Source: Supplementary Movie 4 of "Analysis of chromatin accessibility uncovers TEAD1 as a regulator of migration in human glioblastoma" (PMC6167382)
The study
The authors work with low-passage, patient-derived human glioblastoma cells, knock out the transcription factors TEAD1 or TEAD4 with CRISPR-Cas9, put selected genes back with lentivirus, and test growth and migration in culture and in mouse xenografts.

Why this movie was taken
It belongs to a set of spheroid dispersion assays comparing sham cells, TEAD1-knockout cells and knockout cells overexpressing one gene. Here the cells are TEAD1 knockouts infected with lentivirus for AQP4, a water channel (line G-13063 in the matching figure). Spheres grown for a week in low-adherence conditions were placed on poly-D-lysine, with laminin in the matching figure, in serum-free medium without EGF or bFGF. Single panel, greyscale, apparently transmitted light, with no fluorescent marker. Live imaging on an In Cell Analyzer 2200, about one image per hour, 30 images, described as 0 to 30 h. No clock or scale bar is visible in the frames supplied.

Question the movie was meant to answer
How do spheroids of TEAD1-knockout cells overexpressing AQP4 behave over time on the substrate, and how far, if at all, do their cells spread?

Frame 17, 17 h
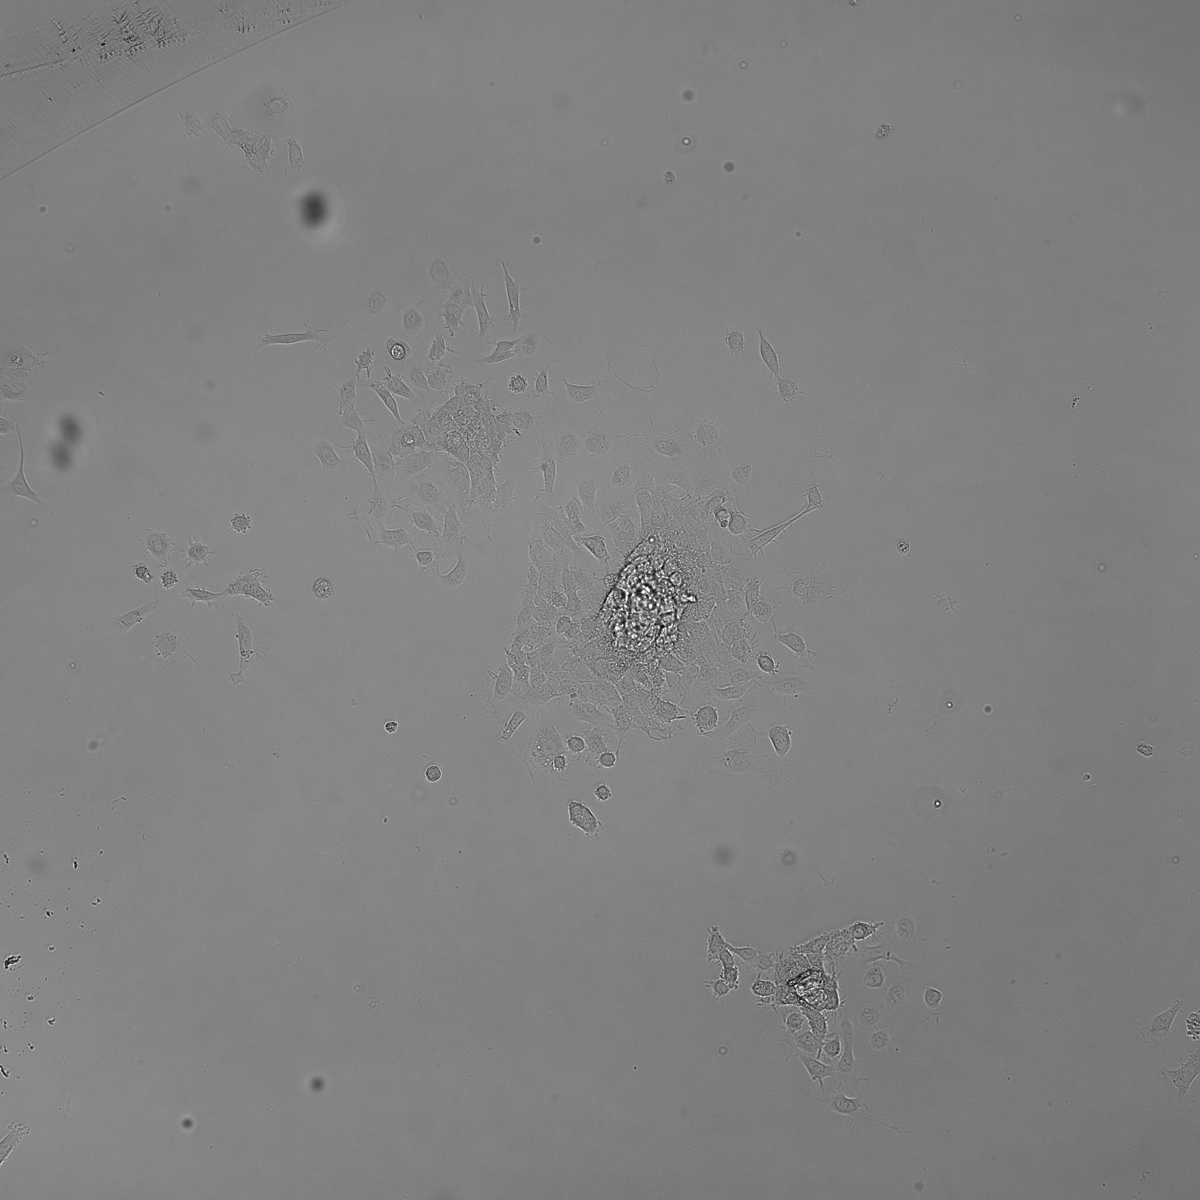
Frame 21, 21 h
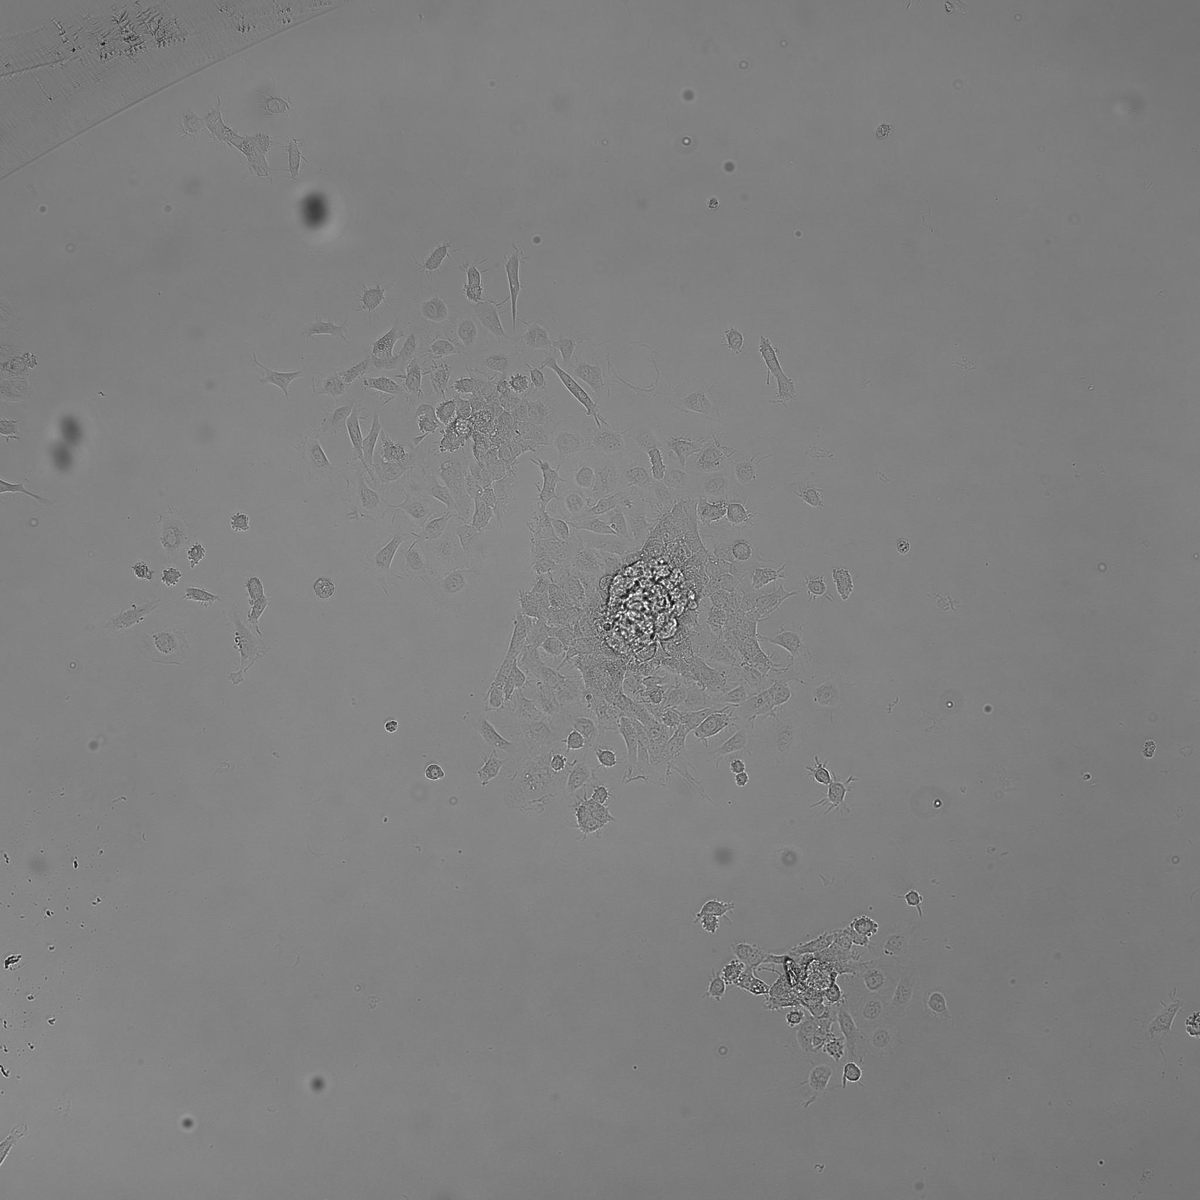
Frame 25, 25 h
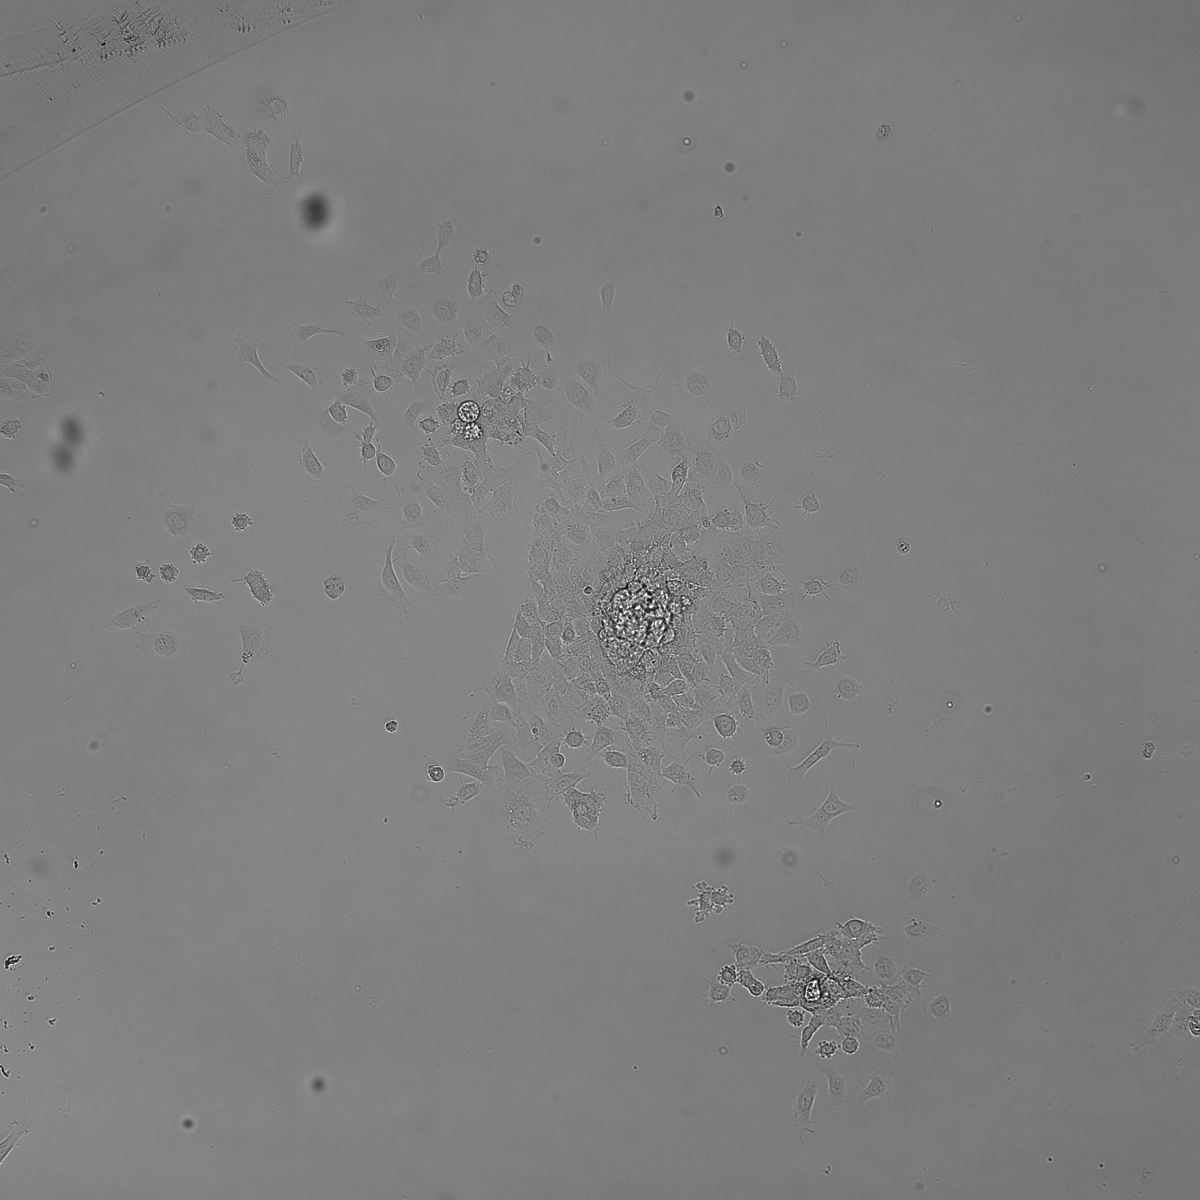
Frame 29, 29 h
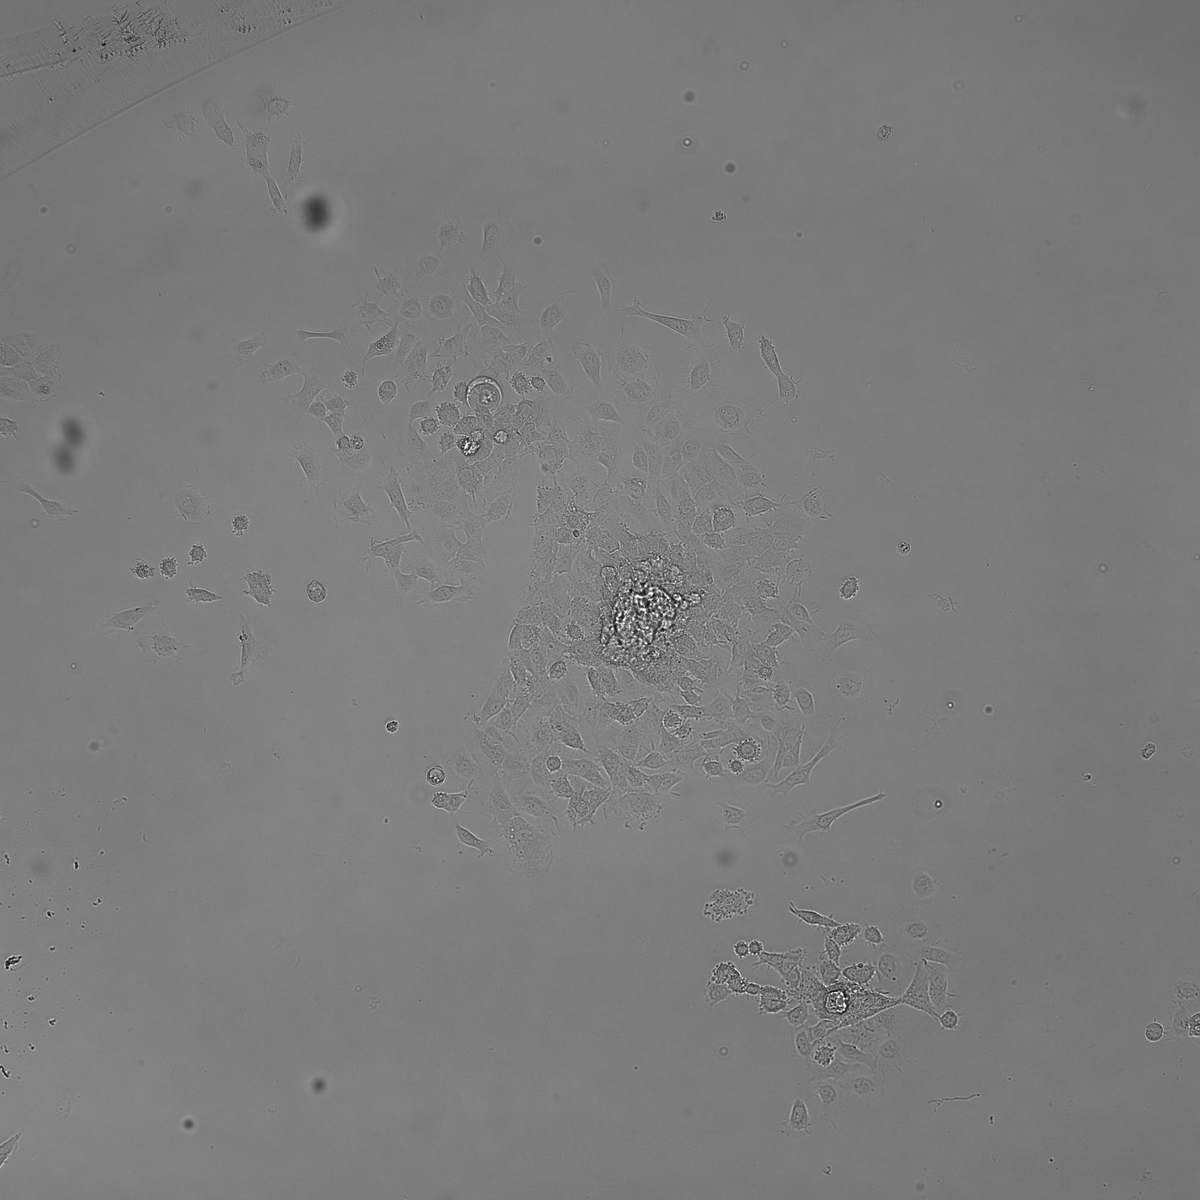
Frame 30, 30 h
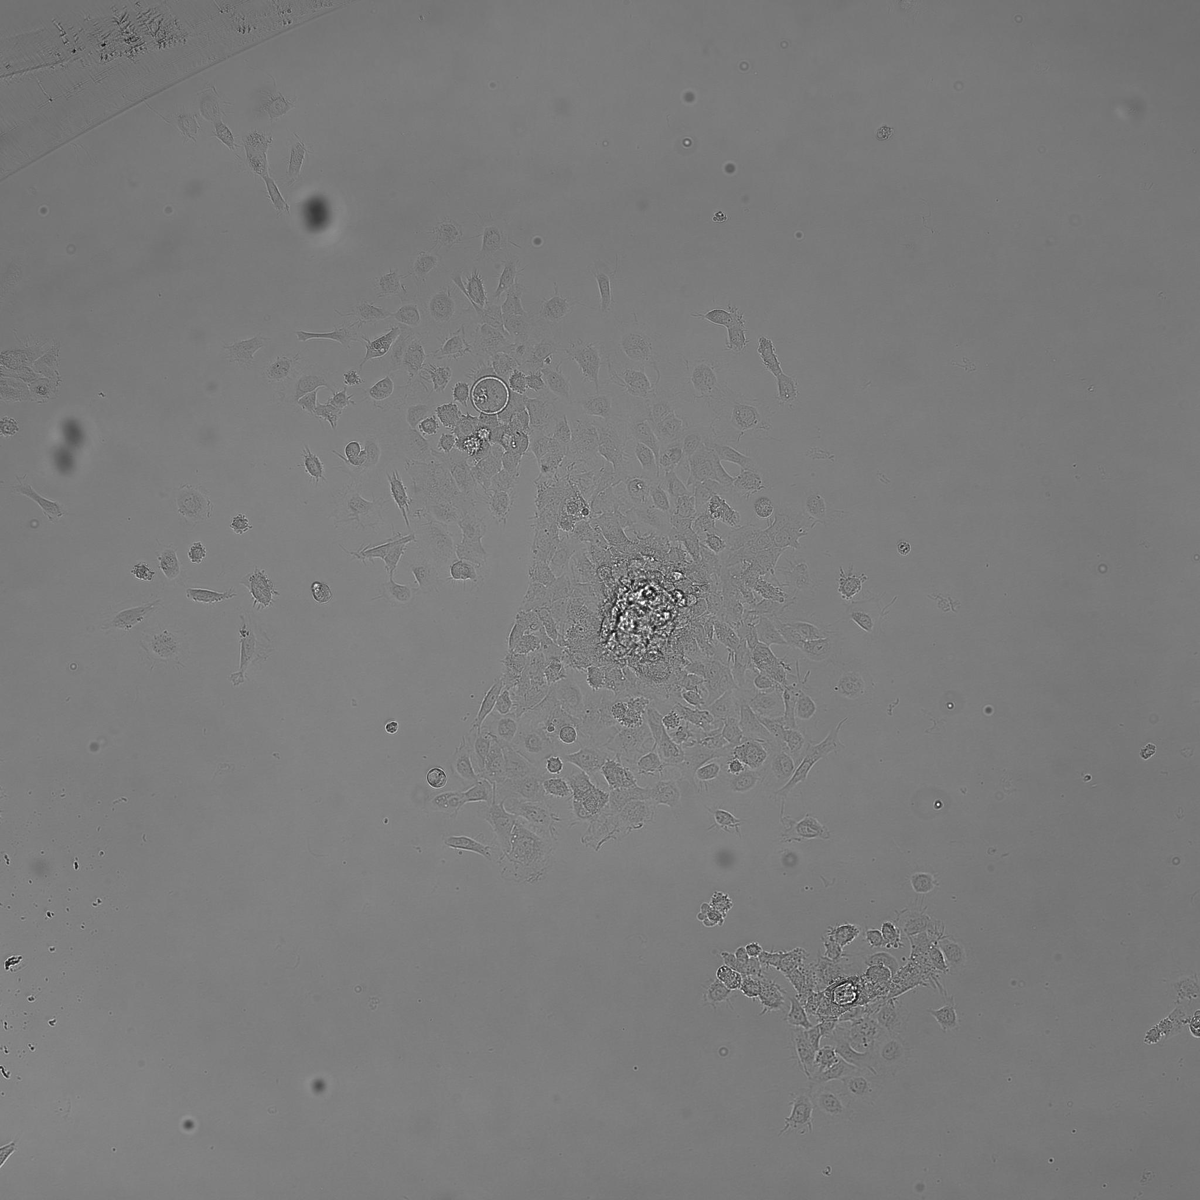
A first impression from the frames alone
One cell inflates for hours into a clear ring-like body with its granular contents pushed to one side. Seen: a round cell stands out sharply at 24 h, then widens every hour. By 28-30 h it is a large clear ring with eccentric granular material and a smooth rim, and it does not burst or divide. A similar bright round cell is there at 20 h, but its identity with this one is uncertain. Known: water equilibrates across AQP4-bearing membranes in seconds to minutes. Inference: swelling over about 6 h is therefore probably limited by solute entry or by membrane supply to a vacuole or blister, not by water permeability. That makes a simple 'AQP4 swells the cell' reading unlikely. A giant vacuole (methuosis- or macropinocytosis-like), a single large blister, or slow oncotic death would all fit.

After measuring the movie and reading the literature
One tumour cell balloons into a clear sphere
In a film of brain-tumour cells crawling out of small spheres, one rounded cell swelled over about five to six hours into a smooth, clear balloon and had not burst when filming ended; whether it was dying, or affected by the added water channel, was not tested.

What is missing comes first. No dye, focal stack or replicate well accompanies this movie, so death, the nature of the clear space and any role of AQP4 are untested.

What is seen is one cell in one movie. At the flattened remnant of the upper colony a smooth, refractile round cell expands into a clear sphere during the last hours. A circle fitted to its outer edge grows from 10.9 px radius in frame 25 to 19.6 px in frame 30. That is a 1.8-fold rise in diameter and, if the body is a sphere, about six-fold in volume; it is nine-fold if the frame 24 cell is the same one. Growth is fastest early, then slows. The inside loses its coarse texture and the granules gather into one clump that changes place hourly. It had not burst at the final frame; its fate is unknown. The bright round cell at frame 20 cannot be linked to it.

Focus does not explain it: the rim is far sharper than that of an out-of-focus particle. Neighbouring granular cells do not appear to swell, but this is by eye only, because measuring them failed.

None of the four other movies shows a comparable sustained balloon, though the search is weak in dense cores. Two findings speak against a special role for AQP4: the knockout movie, without AQP4 virus, has a smooth-rimmed body that scored as high as several frames of our cell, and the TEAD1-rescue movie has a vacuole-filled round cell. One event cannot support a comparison between conditions.

The best guess is slow osmotic swelling of a dying cell, which fits the reviewed picture of translucent cytoplasm, volume increase and blebbing. Against it, the cell stayed unruptured for hours, and swelling alone need not kill. A giant endocytic vacuole is the main rival; methuosis in glioblastoma shows many fusing vacuoles, and hourly frames could have missed fusion. Entosis is less likely, since the inner cell then shrinks. The first reader's argument that water permeability should not limit a process lasting hours is sensible, but it cannot be tested here.

The paper reports only dispersion for these movies. Its text, Figs 3 and 7, Supplementary Fig. 5 and the searched supplements do not mention or plot such a cell. Nothing linking AQP4 overexpression to such a balloon turned up in a limited search. What remains new is a single example with a growth curve: a familiar kind of event, of low interest.

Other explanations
1. Giant endocytic vacuole (methuosis or fused macropinosomes), about 25%. For: clear lumen, granules pushed aside, known in glioblastoma cells; bright globules in frames 24-26 could be small vacuoles and hourly sampling could miss their fusion. Against: published cases show numerous vacuoles in many cells, with an inducer (PMC3118192); the outer boundary itself grows here. Needs a dextran test.
2. Cell-in-cell (entosis), about 8%. For: round body with an eccentric mass, crescent look in frames 27-29. Against: in hourly films the inner cell shrinks (PMC5624876); here the outer boundary grows.
3. AQP4-driven swelling, about 4%. For: the line carries AQP4 virus (Fig. 7c). Against: 1 cell only, slow, and a smooth-rimmed round body also appears in the knockout movie without AQP4 virus. Needs counts across conditions.
4. Mitotic or senescent rounding, below 3%: no division seen, growth too large.
5. Gas bubble as in 'bubbling death', below 2%: granules inside, interior close to background grey; trigger is UV plus cold (PMC4480731, abstract only).
6. Floating debris or focus artefact, below 2%: rim sharp, continuous growth at the colony.

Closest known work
Nearest opened: PMC3513597, review of oncosis. Same: translucent cytoplasm, volume increase, blebbing, Na+ entry as the driver. Differs: ends in rupture, within minutes to hours under ATP depletion; no glioblastoma spheroid or AQP4 case seen in the passages read.
PMC3118192 (opened): drug-induced methuosis in U251 glioblastoma. Same: clear vacuoles, rounded detached cells. Differs: many fusing vacuoles in many cells, with an inducer.
PMC5624876 (opened): entosis filmed hourly in A431/MCF7. Same: eccentric mass in a round clear space. Differs: the inner cell shrinks.
Abstracts only: PMC11393741, PMC8363616 (oncosis), PMC4480731 (one bubble per cell after UV/cold), PMC11351575 (AQP4 isoforms and U87 shape; no slow balloon in the abstract).
Left as new: only a single filmed example in this cell line and assay, with its growth curve; no new mechanism.

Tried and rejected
Mean-profile edge fit: jumped between rims in several frames, replaced by the outer-edge circle fit. Ring detectors: first dominated by dark floaters; angular-coverage version failed to rank the visible ring and is not used; a check gave no output; the version in checks recovers the known ring. Rim width of 0.5 px in a check was a faulty calculation; a check gives 1.5 px. Neighbour areas failed: two cells merged into one region and the third was unstable, so 'neighbours unchanged' is only by eye, and my earlier statement that this excludes a change in medium tonicity is withdrawn. Size fits of the Movie 3 vacuolated cell were unstable. Other clear bodies in the small colony and core of the main movie showed no similar growth.

